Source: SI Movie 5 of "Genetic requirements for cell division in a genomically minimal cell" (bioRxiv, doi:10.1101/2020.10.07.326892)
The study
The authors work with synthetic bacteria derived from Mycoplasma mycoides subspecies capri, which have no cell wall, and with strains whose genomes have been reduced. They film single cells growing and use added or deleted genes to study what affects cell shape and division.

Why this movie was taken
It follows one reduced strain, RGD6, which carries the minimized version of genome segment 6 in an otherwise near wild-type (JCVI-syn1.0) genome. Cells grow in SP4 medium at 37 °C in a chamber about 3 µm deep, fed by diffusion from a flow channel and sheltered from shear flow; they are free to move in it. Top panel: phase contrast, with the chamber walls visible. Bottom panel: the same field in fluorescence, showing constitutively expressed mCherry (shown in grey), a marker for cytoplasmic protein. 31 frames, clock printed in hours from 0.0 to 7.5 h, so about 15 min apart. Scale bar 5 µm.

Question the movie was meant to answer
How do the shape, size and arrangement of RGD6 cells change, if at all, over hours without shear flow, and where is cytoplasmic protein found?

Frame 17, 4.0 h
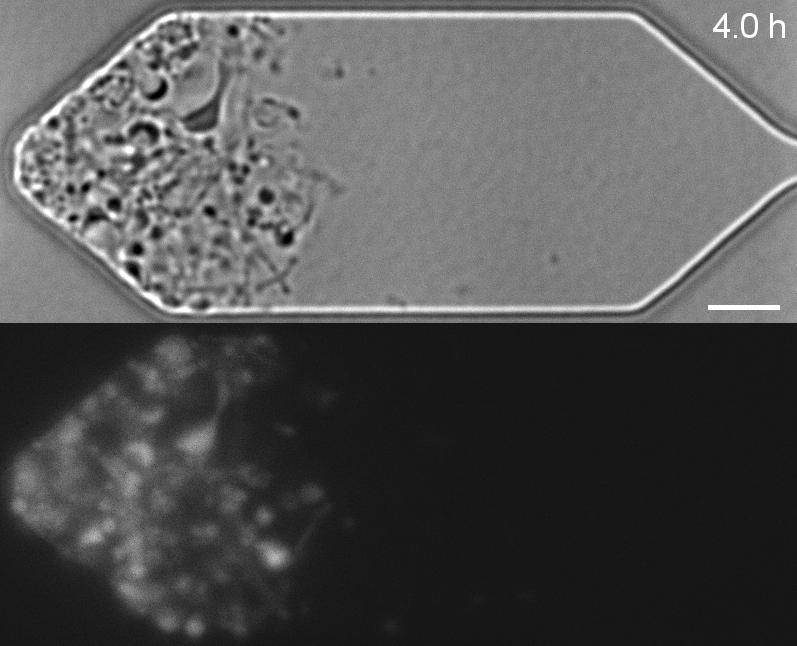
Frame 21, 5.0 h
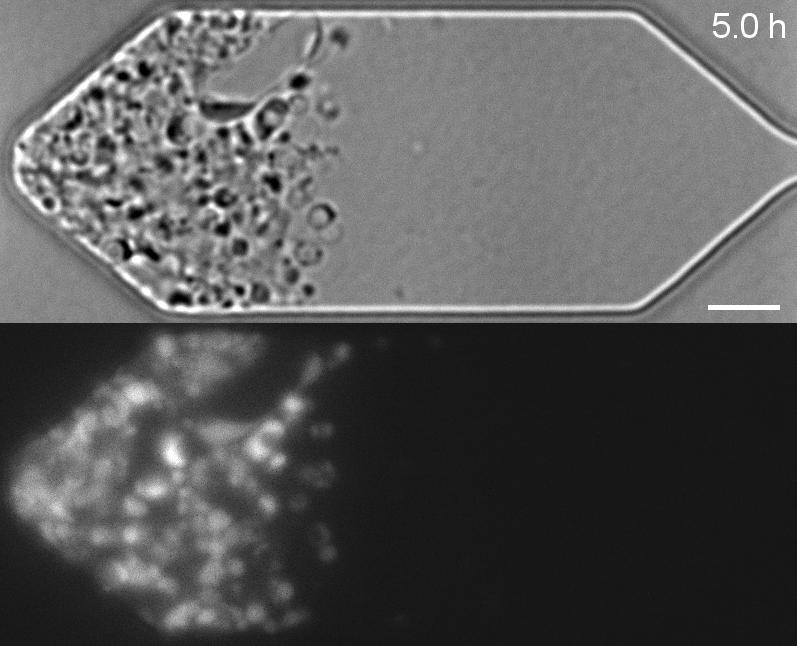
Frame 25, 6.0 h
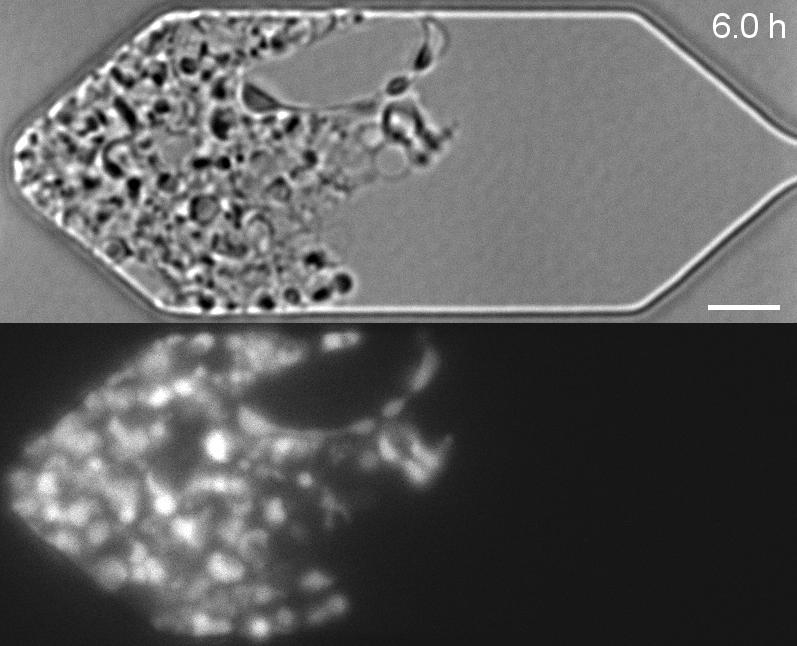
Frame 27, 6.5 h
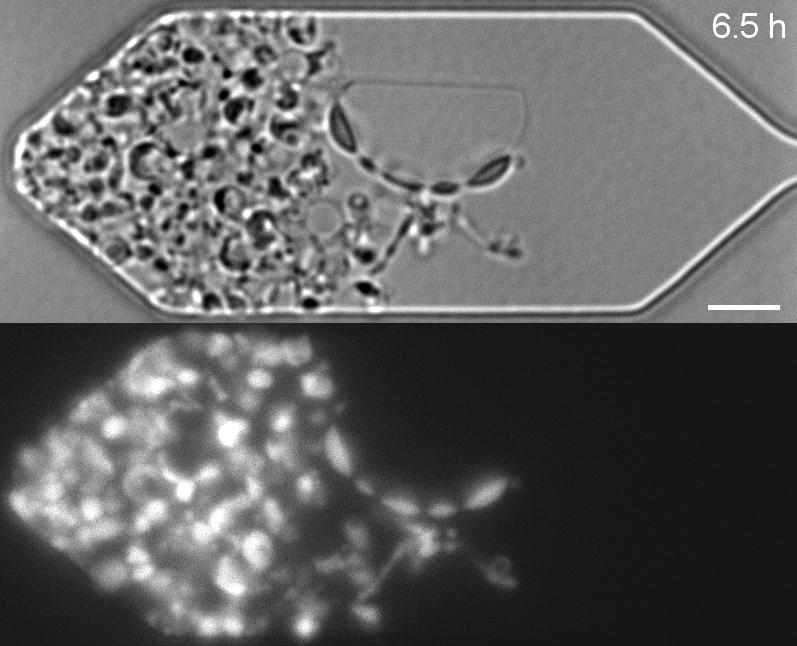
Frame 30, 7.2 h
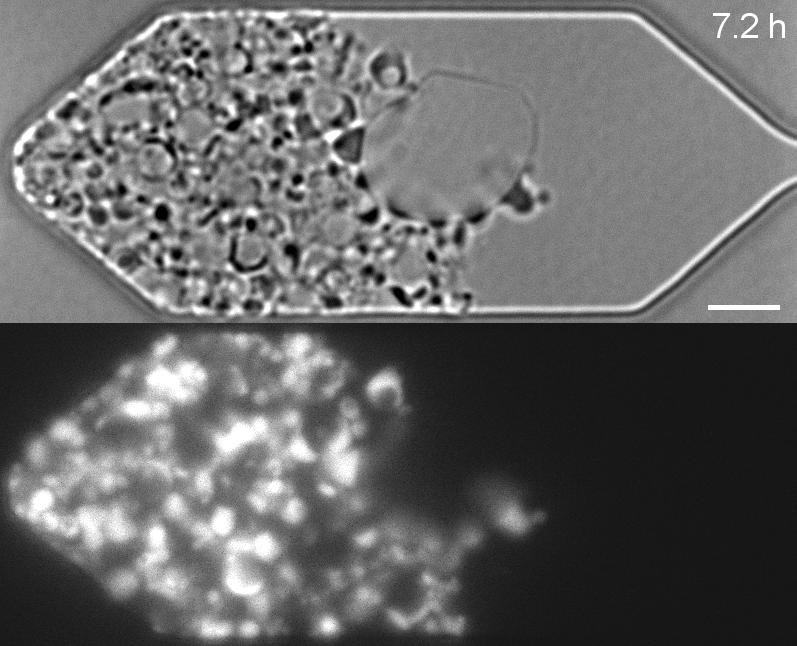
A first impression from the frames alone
Cytoplasm breaks from wedge and strand into lenses, then smooths into fewer pockets. Seen: a wedge with a tail (4.0 h) becomes two lobes joined by a neck (4.2–4.8 h), then a wedge, thin strand and beads (5.2–6.0 h), five unequal lenses (6.2–6.5 h), and finally fewer, smoother lenses (7.5 h). mCherry between lenses is weak. Inference: this looks like dewetting. If cytoplasm lies between an outer and a vacuolar membrane that adhere or are tense, it would be squeezed from zippered zones into lenses that later merge. Lens edge angles would then report adhesion and tension. Pearling of a tubular cell lying on a vesicle, or separate cells adhering to it, would look alike. Related work in the notes reports strand-linked vesicles in Listeria L-forms. If pockets do become isolated and carry DNA, this would be a physical route to partitioning cytoplasm without dedicated constriction.

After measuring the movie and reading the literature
Cytoplasm forms a row of lenses on sac
On one swelling, empty-looking sac in a wall-less bacterium with a reduced genome, a patch of cytoplasm is followed by a strand and then a row of five lens-shaped pockets; whether they all come from one cell is untested, and their later merging is not shown.

The tests that would decide this claim cannot be run on this movie: no membrane or DNA stain, no bleaching and no osmotic shift. All that follows concerns one sac in one of six movies.

RGD6 cells lack a wall and form sacs without mCherry. The reader saw cytoplasm on the rim of the biggest sac break into lenses and then smooth into fewer pockets, and suggested dewetting between two membranes.

The row of lenses is there. A fluorescent body is followed by eye through frames 13-18 with half-maximum area 4.1-4.8 µm², with a clear sac beside it by frames 16-17. Frame 19 shows two lobes and a neck; frame 23 a wedge, a strand and two further lenses. Frames 26 and 27 each give five peaks of 71-135 grey levels separated by valleys of 13-34, in the same order. The lenses are also distinct in phase. The gaps keep a weak ridge that the bare wall lacks, so blur or a thin tube remain possible.

Several measurements go against the simple story. Total pocket area in frames 26-27 is about 2.5 times that of the earlier body, so cytoplasm grew or neighbours joined. Automatic counts in frames 22, 25 and 28 are contaminated or split one pocket in two. The link across frames 19-25 is visual. Five or more pockets are still seen by eye to frame 30, and the fall to three comes in one interval, with sac rounding and blurred pockets over its face. Merger is therefore not shown.

I lean, at about even odds, to most lenses descending from one cell stretched along its growing sac. Pearling of a tubular cell and adhesion of separate cells remain open, and nothing here tests dewetting. Timing is unsafe: Fig 4E implies 30 min per frame, the movie clock 15.

The paper reports the growing mCherry-free vesicle with contiguous mCherry cells and prints frames 19 and 31 without comment on lenses. Fig S2C shows a nucleoid-positive dome on another or later sac. None of five other movies showed a lens row in the sampled frames, but only SI 4 is the same strain.

The nearest paper opened describes vesicle-filled wall-less cells whose cytoplasm is left as discontinuous peripheral patches; related work describes beading filaments and bead-linking tubes. What remains new is a time-ordered wedge-to-lens sequence on one mycoplasma sac. A membrane and DNA stain at the five-lens stage, with bleaching of one lens, would test its cause.

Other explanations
Physical rivals overlap with the descent question, so these do not sum to one. (a) A tubular cell pearling on the sac, about 35%: for, the authors report filaments, pearling and vesicles at filament ends, and the strand in frames 22-25 looks tubular; against, lenses are unequal and follow the sac wall. (b) Separate cells stuck to, or added to, a passive sac, about 45% for a substantial share of the lenses: for, the authors' legend says cells containing mCherry were contiguous with its surface, the area rise, and triangular pockets that look pulled by neighbours; against, the neck and strand in frames 19-25. (c) Optical artefact, under 5%: lenses in both channels, unsaturated. (d) For the final drop in number: sac roll and defocus, about 70%, against true fusion.

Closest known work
Nearest: PMC12912728 (opened at matching passages), wall-less Gram-positive cells with large hollow vesicles, cytoplasm sandwiched between them, and in late cells 'restricted to discontinuous patches around the periphery'. Same end state. What is left: a time-ordered wedge, strand and lens sequence on one sac, in a genome-reduced mycoplasma. PMC10963365 (opened at passages): filaments turn into strings of beads, likened to Rayleigh-Plateau instability; beads are not on a sac rim. PMC5123018 (opened at passages): Listeria L-form pearls joined by tubes, cytoplasmic continuity shown by bleaching; DNA-free primary vesicles. PMC7264237 (opened at passages): vacuole growth in giant protoplasts; no lens break-up in the passages read. Not opened, abstracts only: PMC3368840, PMC10203268 and PMC9965763.

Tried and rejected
Merger into fewer pockets: unproven, as the drop coincides with sac rounding and defocus. Saturation and channel offset as causes of the lenses: rejected. Conserved cytoplasm merely divided: contradicted by the roughly 2.5-fold area rise. Peak counts in frames 22, 25 and 28 not used as lens counts, because neighbours contaminate them or one pocket splits. Edge angles: not measured; halos, 3 µm depth and tugging neighbours make them unsafe. Matching Fig S2C to this sac: undecided. Rates: not given, since movie and figure clocks differ twofold.

